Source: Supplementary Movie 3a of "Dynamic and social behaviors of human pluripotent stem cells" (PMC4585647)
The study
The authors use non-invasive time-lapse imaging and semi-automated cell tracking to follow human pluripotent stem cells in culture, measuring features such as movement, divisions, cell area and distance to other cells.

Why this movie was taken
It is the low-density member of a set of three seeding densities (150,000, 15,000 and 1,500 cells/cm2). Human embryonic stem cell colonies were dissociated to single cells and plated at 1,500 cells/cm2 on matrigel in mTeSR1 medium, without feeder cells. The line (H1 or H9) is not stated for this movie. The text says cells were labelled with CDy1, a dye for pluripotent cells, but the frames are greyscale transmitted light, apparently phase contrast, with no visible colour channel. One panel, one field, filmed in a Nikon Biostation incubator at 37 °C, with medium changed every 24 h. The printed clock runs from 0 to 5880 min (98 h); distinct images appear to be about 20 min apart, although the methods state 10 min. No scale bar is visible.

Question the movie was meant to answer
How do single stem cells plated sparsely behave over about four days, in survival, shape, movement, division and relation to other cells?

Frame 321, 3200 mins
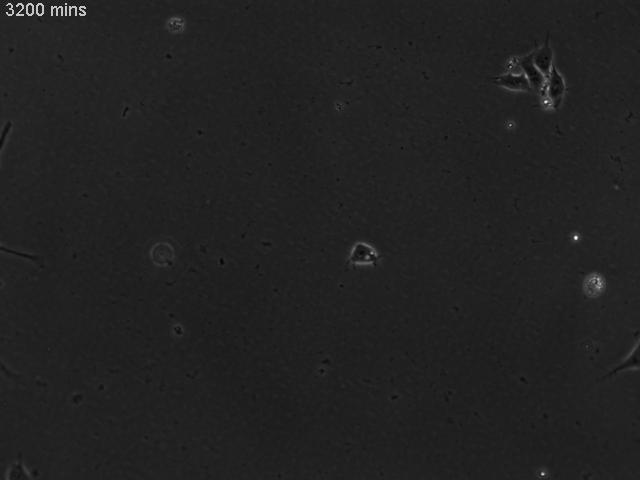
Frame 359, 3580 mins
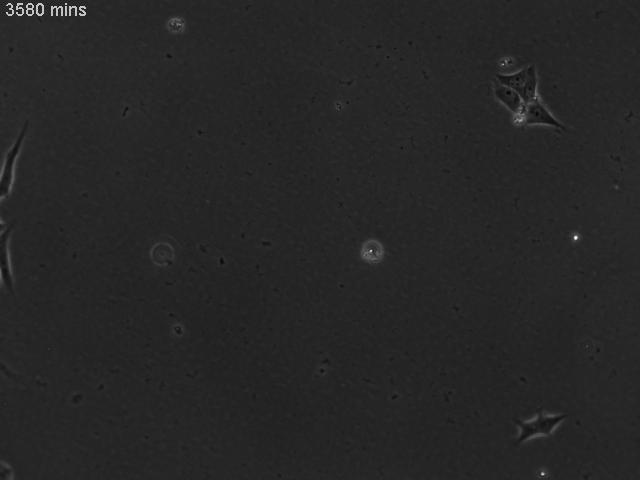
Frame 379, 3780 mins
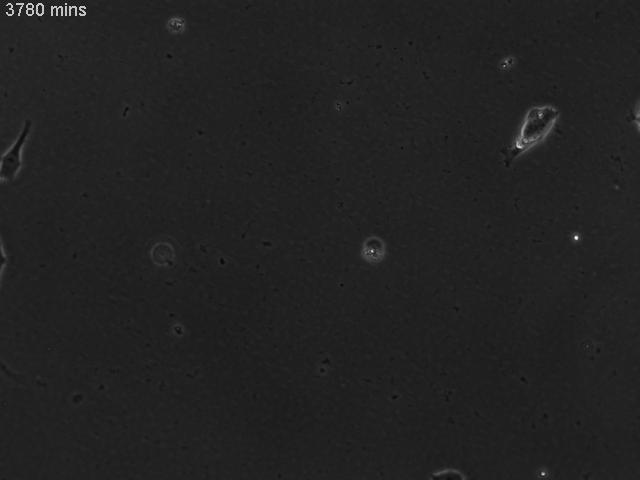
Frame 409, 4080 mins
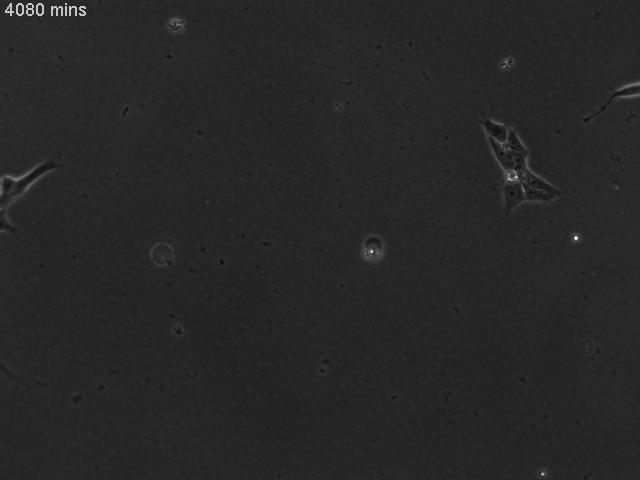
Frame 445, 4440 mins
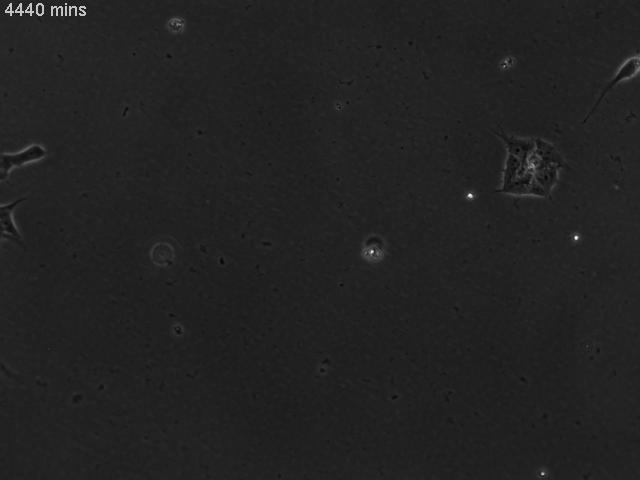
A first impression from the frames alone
A whole colony contracts, blebs, extends one foot, becomes a single spindle, then flattens: the shape cycle of one cell. Seen: after a probable division at 3650-3690 min, the colony pulls into a compact oval, blebs around nearly its whole margin at 3720-3730, extends a foot from one end at 3780, is one two-pointed spindle at 3860, and is a flat sheet of separate polygonal cells by 4030. The isolated cells and the sister pair (1430-1600 min) show similar contract-bleb-re-spread cycles. Known: high actomyosin tension causes blebs, and cadherin junctions transmit tension. Inference: the group briefly shares one mechanical polarity, as if its cortex were continuous. Because blebbing usually signals dissociation stress in these cells, recovery of every visible part suggests contact makes it survivable. The trigger is unknown; the preceding mitosis is only one candidate.

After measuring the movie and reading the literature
Tiny stem-cell colonies contract, bleb and re-spread together
In three of three sparsely seeded human embryonic stem-cell colonies that could be measured, the whole group of cells shrank together and then spread out again, usually with surface blebs, but what triggers it is not settled: some episodes follow divisions, some follow medium changes, and one follows neither visibly.

The cause is untested: these phase movies contain no myosin, membrane or nuclear marker, and five episodes are too few for a timing test.

The event is real. At about 3,560 min the main colony in 3a is a flat sheet of about four cells. One rounds at 3,640-3,660 min and looks two-lobed soon after. The outline falls from 3,424 px (SD 178) to about 2,120 px and stays below its earlier range for 20 frames. Blebs ring the margin at 3,710-3,730 min, feet extend, a polygonal phase follows, then a spindle (aspect 3.3) that blebs again at 3,870-3,890 min. By about 4,000 min it is a flat sheet of six or seven cells. Drift and focus do not explain it.

It repeats. Three of three measured low-density colonies show it, with five multicellular episodes: two in 3a, one in 4a, two in movie 6. Blebbing is plain in three of the five. Mid-density cells and fibroblasts were only skimmed, so there is no measured negative control.

The trigger is mixed. A probable division is seen in two of five episodes, both in one lineage; three of five follow or coincide with a likely medium change, shown by lost debris or a 'Stimulation' label; the two-cell episode in 3a has both; one in movie 6 has neither. For the four-cell episode I favour near-synchronous sister divisions in a linked, contractile group, at about 45%. The rise in cell number, the same order one generation earlier and the paper's near-synchronous lineage tree support it. Against it, area was falling as the first cell only began to round, nearly the whole margin blebbed, later single rounded cells caused no collapse, and a neighbour at the right edge blebbed at the same time.

A shared polarity or cortex remains inference. The claim that contact makes blebbing survivable is not supported, since the lone founder also recovered.

The paper shows some of these shapes in unlabelled stills, Figs 1a and 4b, but no passage I read describes the cycle; Figs 3, 5-7 and S3-S5 were not opened as images. The nearest paper opened, PMC6414319, treats dynamic blebbing of freshly dissociated hESCs. What remains is a new case of a known kind: attached colonies doing it together, days later.

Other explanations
1. Intrinsic, shared contraction cycle not needing division or medium change, the first reader's view (about 25%). For: movie 6 at 194-204, area from about 3,007 (frame 188) to 1,991 (198) and 3,688 (206), blebbing at 195 and 202, no label and no division identified; second bleb bout in 3a. Against: only 1 of 5 episodes has neither visible partner; hidden divisions are not excluded; no internal borders or polarity can be seen.

2. Medium exchange (about 20% for this episode). For: 3 of 5 episodes follow or coincide with one. Movie 6: 2,358 to 1,525 px between frames 138 and 139 while 'Stimulation' is displayed (136-140). That the label marks perfusion is my inference. 4a: bright spots 269 to 30 at 264-268, then area about 19,350 to 9,666 px at 286, partly recovered to about 15,300 by 310. 3a two-cell episode: about 2 to 2.5 h after the wash near 2,580 min. Medium was changed every 24 h by perfusion. Against here: no wash or field jump at 3,600-3,750 min. For here: the right-edge cell blebs at the same time.

3. Stress or locally shared cue from unseen neighbours (about 5%): only the right-edge cell supports it.

4. Focus, drift, splice or overlap alone (about 5%): drift and focus checks speak against it; piled-up cells may still smooth the outline.

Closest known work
Opened:
- PMC6414319 (passages): dynamic blebbing of dissociated hESCs during passaging, distinct from apoptosis; blebbing cells attach poorly to Matrigel. Same: cell type, Matrigel and mTeSR, bleb behaviour that need not mean death. Differs: freshly dissociated cells. The passages I read do not describe an attached colony contracting and re-spreading as one, days after plating. That is what is left as new.

Not opened (search titles and openings only):
- PMC4696517: mitotic MDCK cells push on surroundings; no colony collapse in the opening.
- PMC12822358: supracellular contractility in neural crest clusters; chemotaxis rather than a bleb cycle.
- PMC5428844: motion of single and paired hESCs.
- PMC7614879: mitotic rounding and re-spreading with oncogenic Ras.

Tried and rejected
- Looser segmentation that merged debris, replaced.
- Splice, drift and focus artefacts: not supported.
- 5-7 cells beforehand: rejected, about 4.
- My first draft's general division explanation and its size limit of about seven cells: weakened, because movie 6 shows contraction with no identified division and 4a contracts at larger size.
- Contact makes blebbing survivable: not supported; the lone founder blebs at 143-155 and re-emerges as two cells. Survival of every cell was not tracked.
- 4a spindle at 132-143: not counted, coincides with a medium and field change.
- Movie 6 elongation at 238-241: not counted, area did not fall.

